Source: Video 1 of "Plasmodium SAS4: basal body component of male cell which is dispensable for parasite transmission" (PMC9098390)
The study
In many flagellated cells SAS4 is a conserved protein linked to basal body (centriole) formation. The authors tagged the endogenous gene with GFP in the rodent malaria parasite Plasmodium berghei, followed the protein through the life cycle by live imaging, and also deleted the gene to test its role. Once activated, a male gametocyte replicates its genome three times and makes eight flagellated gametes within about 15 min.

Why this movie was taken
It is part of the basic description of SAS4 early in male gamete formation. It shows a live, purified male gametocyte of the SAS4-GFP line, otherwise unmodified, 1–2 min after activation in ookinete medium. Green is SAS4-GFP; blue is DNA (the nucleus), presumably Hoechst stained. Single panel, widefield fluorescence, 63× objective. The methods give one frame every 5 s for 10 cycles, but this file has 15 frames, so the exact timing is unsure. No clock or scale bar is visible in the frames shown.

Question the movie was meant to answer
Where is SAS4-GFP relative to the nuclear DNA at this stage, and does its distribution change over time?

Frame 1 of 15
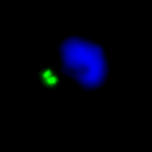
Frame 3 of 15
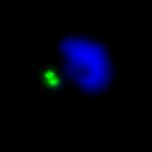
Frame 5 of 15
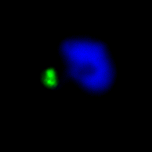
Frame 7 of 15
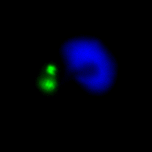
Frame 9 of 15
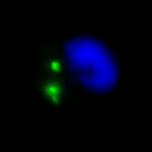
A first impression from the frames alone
A faint DNA strand links the chromatin to only one of the two SAS4 sets, before and during their separation. Seen: wisps in frame 2 become a faint DNA-stained strand by frame 3. It runs from beside the chromatin hollow to the lower SAS4 focus, persists through most frames to 9 and reaches that set again in frame 9. Its outer end follows the set until about frame 9, then lags from frame 10. The other set, equally bright early on, never carries it, which argues against GFP bleed-through. Known: poles and basal bodies are coupled across an intact envelope. Inference: a thin nuclear extension or a few chromosome ends held at one pole, so DNA attachment to the two halves may be unequal before any genome division. Organelle DNA beside the organizing centre, or a matching strand on the other set lying out of focus, would look similar.

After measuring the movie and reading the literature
Faint DNA-stained strand tracks one basal-body set
In one activated male malaria parasite, a faint DNA-stained strand sticks out of the nucleus and follows one of two separating flagellum-base clusters for about 40 seconds, then falls short of it; what holds the strand is untested.

A newly activated male gametocyte must separate two clusters of basal bodies in the cytoplasm while its chromosomes stay inside an intact nucleus. The first reader saw a faint DNA-stained strand running to one of the two SAS4-GFP clusters. What the strand is cannot be tested here: there is one cell, one plane, a clipped display, and no kinetochore, envelope or organelle marker.

The strand itself is real. Brightened blue frames show it from frame 3, with wisps in frame 2. In frames 3-11 it extends 21-29 px from dense chromatin, against a halo of 4-6 px. It is not GFP leakage: bright foci in frames 1 and 12-15 carry no blue.

The strand comes within 6 px of the lower cluster in 10 of 15 frames and of the upper in 1 of 15, frame 3. Once the clusters are apart (frames 7-15) the counts are 5 of 9 and 0 of 9; in the last 4 frames it reaches neither and persists as a prong beside the nucleus. In frames 3-11 the tip stays about 6 px from the lower cluster while the upper moves away.

Several results weaken the original claim. Before separation the clusters are about 7 px apart, so "only one set" is unresolved then. Strand intensity follows the halo, and a dimmer upper link could be clipped away. A straight-line coverage test favoured the lower set only modestly in some frames and the upper in frames 1, 12 and 13. Video 2 shows no clear strand, 0 of 1, though it is a later stage.

My best guess, about 55%, is DNA held at the nuclear pole that is paired with the far basal-body set. The source paper shows kinetochores beside SAS4, then bridging the two sets. In 1 of 2 super-resolution cells, kinetochores form a column across the dim gap to a set outside the bright DNA. Against this, no blue is seen on the line between the sets, where a bipolar spindle should lie (by eye), and Fig S2C shows no strand. A DNA-bearing envelope fold is the main rival; envelope loops are known at this stage.

The passages read do not describe the strand, and it is practically invisible in Fig 1C. The coupling of poles, kinetochores and basal bodies is published. What is left is a live DNA-stain view of it in one cell, so I call it a new case of a known kind. Unequal chromosome attachment to the two poles is possible, about 10%, but undemonstrated.

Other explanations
1) Nuclear-envelope fold carrying some DNA, not attached to the pole: ~20%. For: SUN1-marked loops extend beyond Hoechst in activated males; a prong stays after the set moves on. Against: close tracking in frames 3-11.
2) Focus or display effect creating the one-sidedness or much of the apparent link: ~15%. For: clipped floor; strand sum tracks halo; lower set broader than upper in frames 6-11 (area above half peak 62-99 against 48-74 px), so it is at another depth or larger; coverage test weakly selective. Against: the tip moves with the lower set; blue near the upper set is zero or almost zero in frames 7-15.
3) Organelle DNA (apicoplast or mitochondrion) by the organising centre: ~8%. For: dim, elongated, no marker excludes it; detached fragments in frames 2 and 12-13. Against: joined to chromatin in most frames and shortens toward it.
4) GFP bleed-through or compression: ~2%. Zero blue under bright green in frames 1 and 12-15.
5) Truly unequal attachment of chromosomes to the two sets: ~10%, a subset of the best explanation; not demonstrated.

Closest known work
Nearest: PMC9098390 (source, opened) - SAS4 sets coupled to an NDC80 focus and bridge, with one SIM cell showing the far-pole kinetochore column. Left as new: only a live DNA-stain view of a strand tracking the far set, in 1 cell.
PMC7340582 (passages read): live NDC80, focus at 1 min, bridge by 2 min, arched around the nuclear mass; marker is kinetochore, not DNA; no asymmetry found in passages read.
PMC12092005 (passages read): SUN1 envelope loops beyond Hoechst in activated P. berghei males; envelope, not DNA.
PMC8789139 (passages read): filaments tie intranuclear body to basal bodies; spindle with kinetochores at 1-2 min; fixed cells.
PMC10199041 (passages read): introduction states a first hemispindle forms from the pole at the start of endomitosis I; kinetochores bind spindles laterally.
PMC9419145 (passages read): P. falciparum gametocytes, kinetochore-bound chromatin moved along nuclear microtubules, pointed nuclear protrusions; other species, non-mitotic stage.
PMC8473725 (passages read): DNA-free region under the centriolar plaque in blood stages.
PMC9934748 (passages read): first spindle at 1 min; nothing on a DNA strand.
PMC7016506, PMC11414920: search hits only, not opened.

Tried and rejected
Bleed-through rejected. Ordinary chromatin halo rejected as the strand: 21-29 px against 4-6 px. Repeated neighbouring frames: none, mean interframe difference 0.59-1.22. Strand brightness over time not used, as it follows halo width (rho 0.76). Straight-line coverage to each focus was only weakly selective and favours the upper set in frames 1, 12 and 13. Frame 10's lowest green peak (102,54) is a side lobe; (92,54) was used in checks. Blue-green channel offset could not be calibrated: the tip lies consistently on the outer side of the lower focus, so a fixed shift is possible; it would not make the strand reach the upper set after separation. Blue on the line between the two sets was judged by eye only. Searches for one-sided first-spindle attachment and organelle DNA near male basal bodies gave no direct match among the hits.

